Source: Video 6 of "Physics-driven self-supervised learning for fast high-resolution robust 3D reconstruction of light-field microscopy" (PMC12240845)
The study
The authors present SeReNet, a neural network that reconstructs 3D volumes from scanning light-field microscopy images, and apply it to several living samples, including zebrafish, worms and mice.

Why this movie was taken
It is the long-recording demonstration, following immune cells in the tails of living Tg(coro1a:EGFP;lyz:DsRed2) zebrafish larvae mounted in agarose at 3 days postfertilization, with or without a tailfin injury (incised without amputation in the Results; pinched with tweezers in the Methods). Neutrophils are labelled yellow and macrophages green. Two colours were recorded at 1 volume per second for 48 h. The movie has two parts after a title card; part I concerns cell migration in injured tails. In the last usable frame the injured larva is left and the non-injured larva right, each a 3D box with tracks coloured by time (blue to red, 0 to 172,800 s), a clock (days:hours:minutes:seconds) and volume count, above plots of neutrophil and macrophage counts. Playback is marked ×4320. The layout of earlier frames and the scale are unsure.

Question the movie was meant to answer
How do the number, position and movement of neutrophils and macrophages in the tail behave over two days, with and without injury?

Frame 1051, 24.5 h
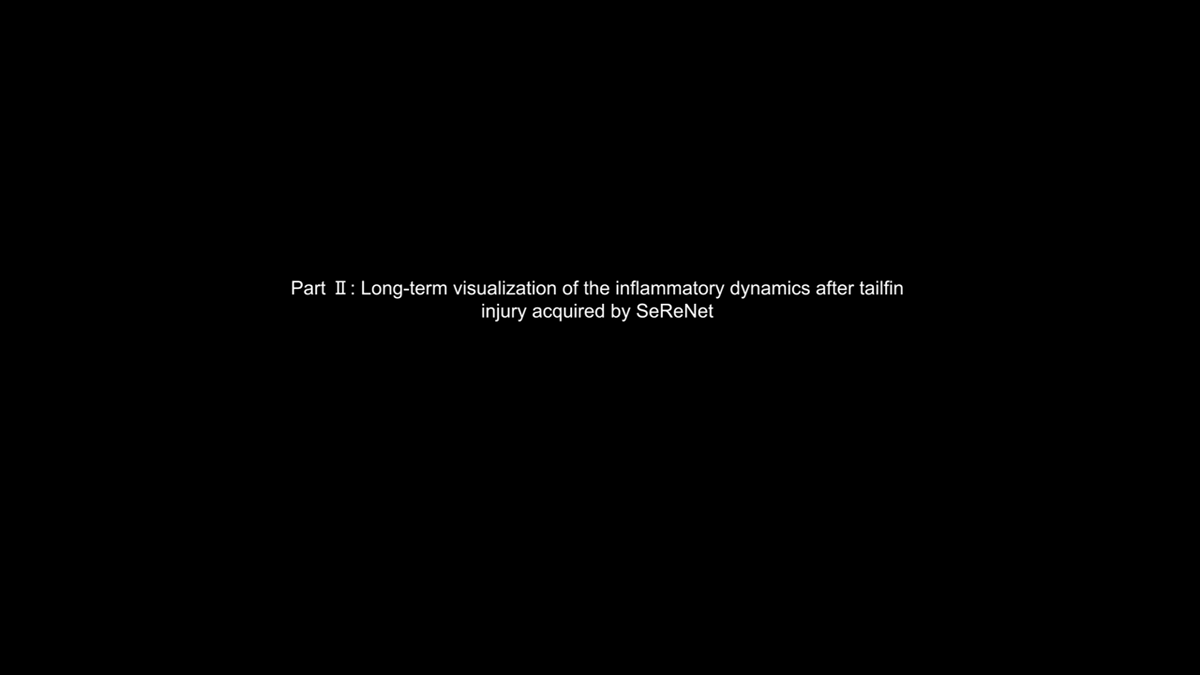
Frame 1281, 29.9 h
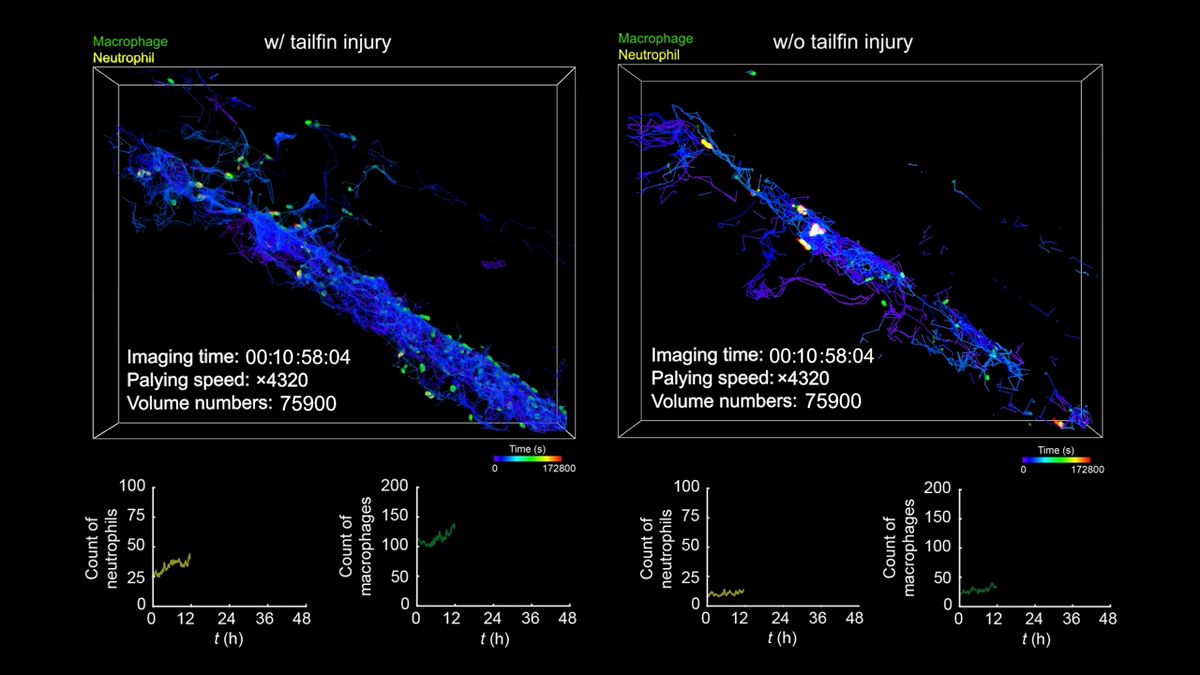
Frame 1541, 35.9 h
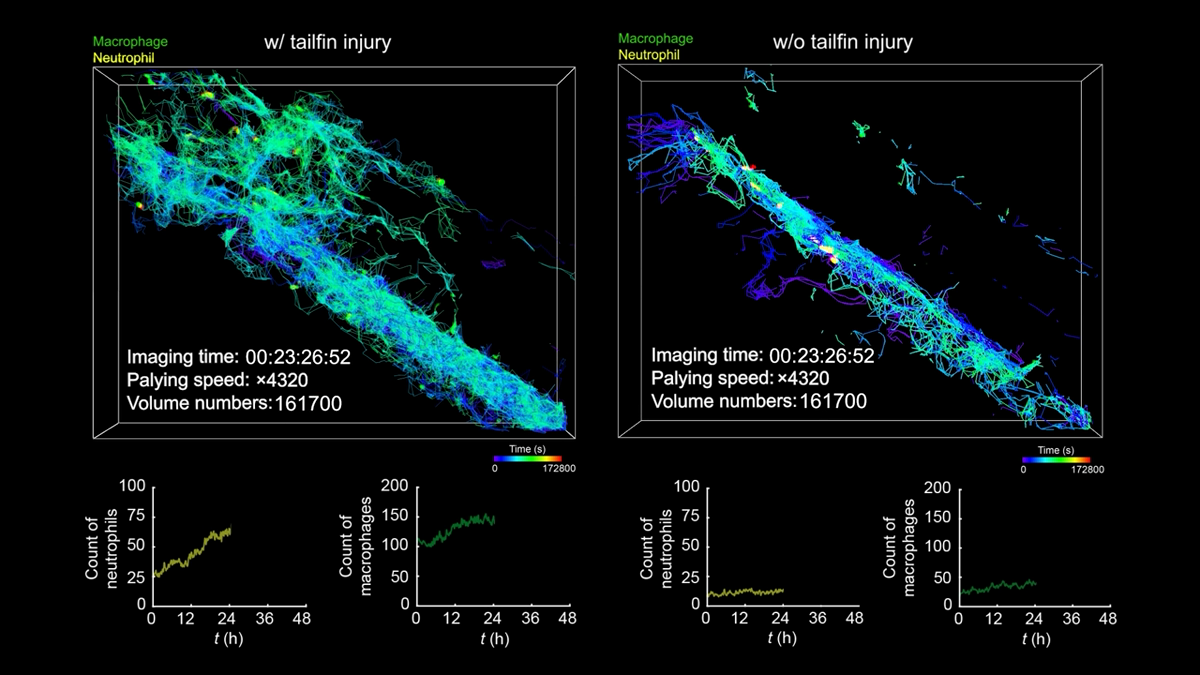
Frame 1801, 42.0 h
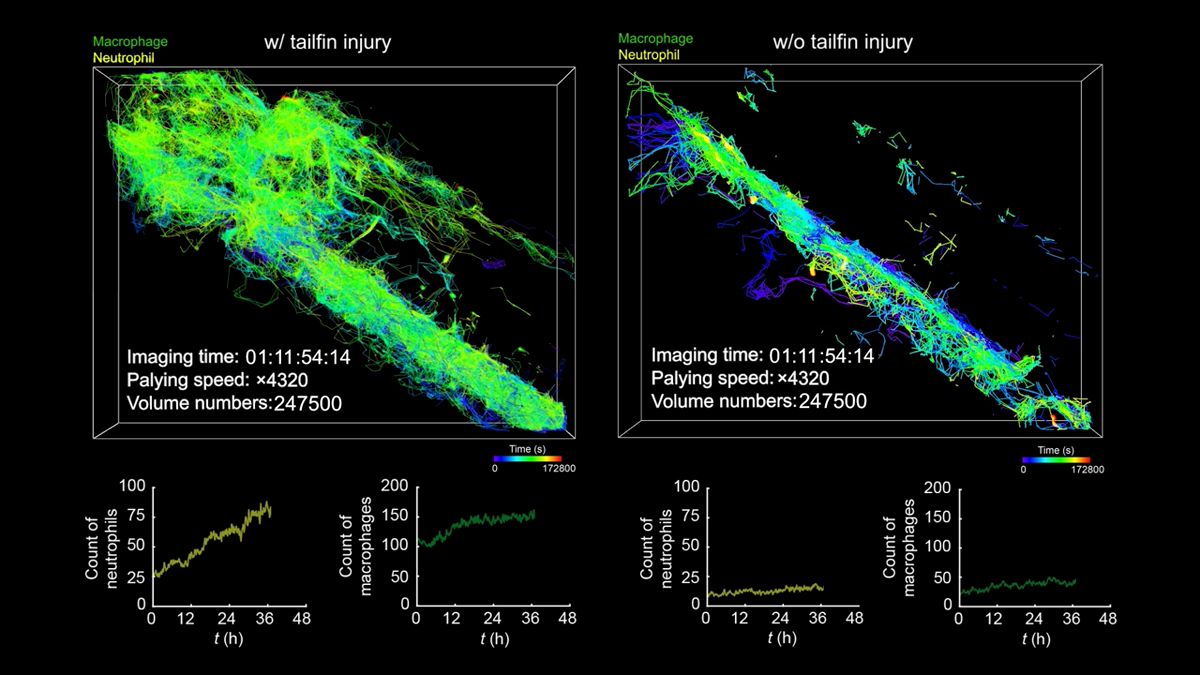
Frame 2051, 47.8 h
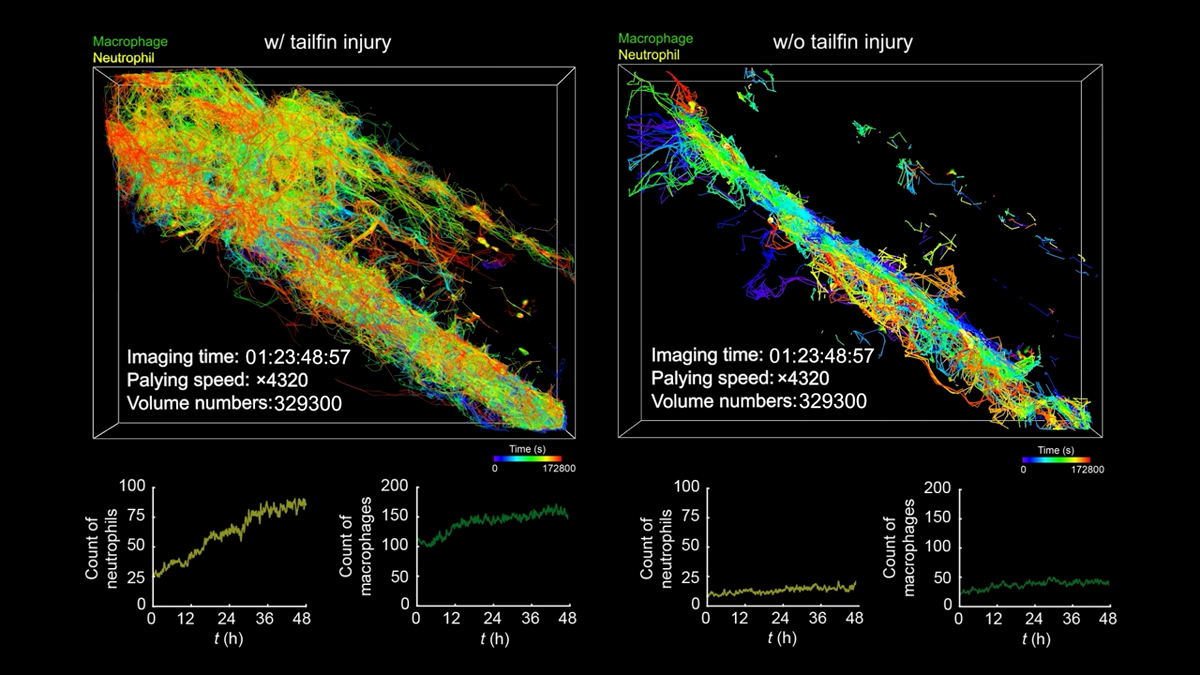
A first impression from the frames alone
A long, narrow leukocyte route opens after about 25 h along the margin opposite the band. Seen: fairly straight tracks bundle along this margin, reach the field edge and thicken to the end. One cell appears to shuttle there near 28 h. The uninjured larva has a row of short, separate track patches along a comparable line from mid-recording. Inference: the same line may be a vessel, nerve or tissue boundary where cells stay locally at baseline and travel after injury. The route could bring cells from outside the field, or carry cells away from the wound.

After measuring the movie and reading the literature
Immune cells travel along the tail's upper edge
In one injured zebrafish tail, immune cells crawl along a narrow line on the (probably dorsal) body edge; a few used it within the first hours, many more later and in both directions, and a similar dorsal route to tail wounds has already been published.

What could not be tested comes first: no vessel or nerve label, no photoconversion and only one injured larva. Identity of the line and origin of the cells are therefore inference, and net exit from the wound was tested and not shown.

The first reader saw a long bundle of tracks along the margin opposite the haematopoietic band and proposed a route opening at about 25 h. The line is real; the opening time is not.

Tracks accumulate on the display, so any used line must thicken. Part I shows the same larva as cells only. Far from the wound at 36-46 h, 24 sightings lie on the line and 7 beside it before the band begins; nearer the wound the separation is poor. Sightings on the line rise from 20 in 29 frames to 78 in 23, though a cell can be seen more than once. The band itself stayed in place, which argues against drift, and single cells make continuous oblique paths.

The line was used from the start. In the first 8 h, 3 of 3 tracked movers went toward the wound, and a yellow/red cell entered from the field edge at about 17 h. Traffic built up in stages outward from the wound, reaching the outer third mainly from about 24 h. Yellow sightings were 0 of 20 before 12 h and 35 of 183 later. The non-injured larva carries much less traffic, but it shows a few long runs, and it also began with fewer labelled cells.

After 24 h movement is two-way: 13 in, 15 out, against 4 in, 0 out before 16 h. That difference is threshold-dependent (p=0.10 or 0.043), so a reversal is only suggested.

In bright field the body edge runs from the injured site to the field edge, parallel to the route. I infer the dorsal trunk margin, by eye.

Fig. 5g plots the bundle without discussion in the passages read. Supplementary Table 3 names a different line of fish, so cell type rests on the authors' colours. The nearest paper, PMC7604347, already reports a more dorsal macrophage route after tail transection, including the dorsal vessel, with crawling on outer vessel surfaces. What is left as new is late, sustained, two-way use in one larva. A vessel reporter with photoconversion at the wound after 24 h, in several larvae, would decide.

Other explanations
1) Outward spread of a crowded wound population along the nearest tissue edge: about 0.3, compatible with the main reading. For: filling in stages outward from the wound and late movement both ways (24-48 h 13 in/15 out); neutrophil departure from wounds fits diffusion (PMC3413999). Against: 4 of 4 early movers were inward, and the line is narrow far from the wound.
2) Skin/fin-fold boundary, lymphatic or nerve rather than DLAV: roughly as likely as the DLAV; location cannot tell them apart.
3) Tracking links between different cells: below 0.05 as the cause of the bundle. Against: raw cells lie on the line and move along it. Some single links may still be wrong.
4) Drift or growth: below 0.05 as the cause. Against: the band's sighting peak stays in the same 10 px bin (70-80 px) in all four epochs of the middle third (233, 259, 223, 191), and cells move both ways in the same epoch.
5) Cumulative display: explains part of the visual thickening, but raw sightings also rise.
6) The injured fish simply has more labelled cells from the start: explains part of the injured/non-injured difference; not excluded.

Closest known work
PMC7604347 (opened), nearest: after tail transection of 3 dpf larvae macrophages take a more dorsal route with increased use of parachordal lymphatics and DLAV over 1-12 h, neutrophils use parachordal lymphatics and dorsal aorta more, cells crawl on outer vessel surfaces, and reverse migration occurs. Same: dorsal route after tail injury, early macrophage use. Differs: vessels labelled and 10 larvae per group there; here no vessel label, one larva, but 48 h and yellow cells on the line after 12 h. PMC3413999 (opened): late neutrophil dispersal from tail wounds modelled as diffusion; no dorsal line in the passages read. PMC4661044 (opened): says earlier studies found no pattern in neutrophil dispersal; studies phenotype, not route. Left as new: late, sustained, two-way use of the dorsal line.

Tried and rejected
First kymograph strip was off the route, replaced in a check. First raw-count script printed nothing, redone in checks. New-pixel counts in the last bin are inflated by the persistence rule and ignored. The strict blob detector gave no links in the non-injured strip; the looser one recovers a few but misses dim runs seen in the kymograph, so no direction claim is made for that fish. The kymograph index ran from -0.68 to +0.15 (outer) and -0.70 to +0.23 (middle) in the injured fish, but it weights bright cells and the non-injured index swings as widely on very few cells, so it is not proof of a switch. Net outflow by trajectories was not significant at three linking distances or two thresholds. Poisson-type p-value for the count rise is discarded because sightings repeat cells. A check was a syntax error.

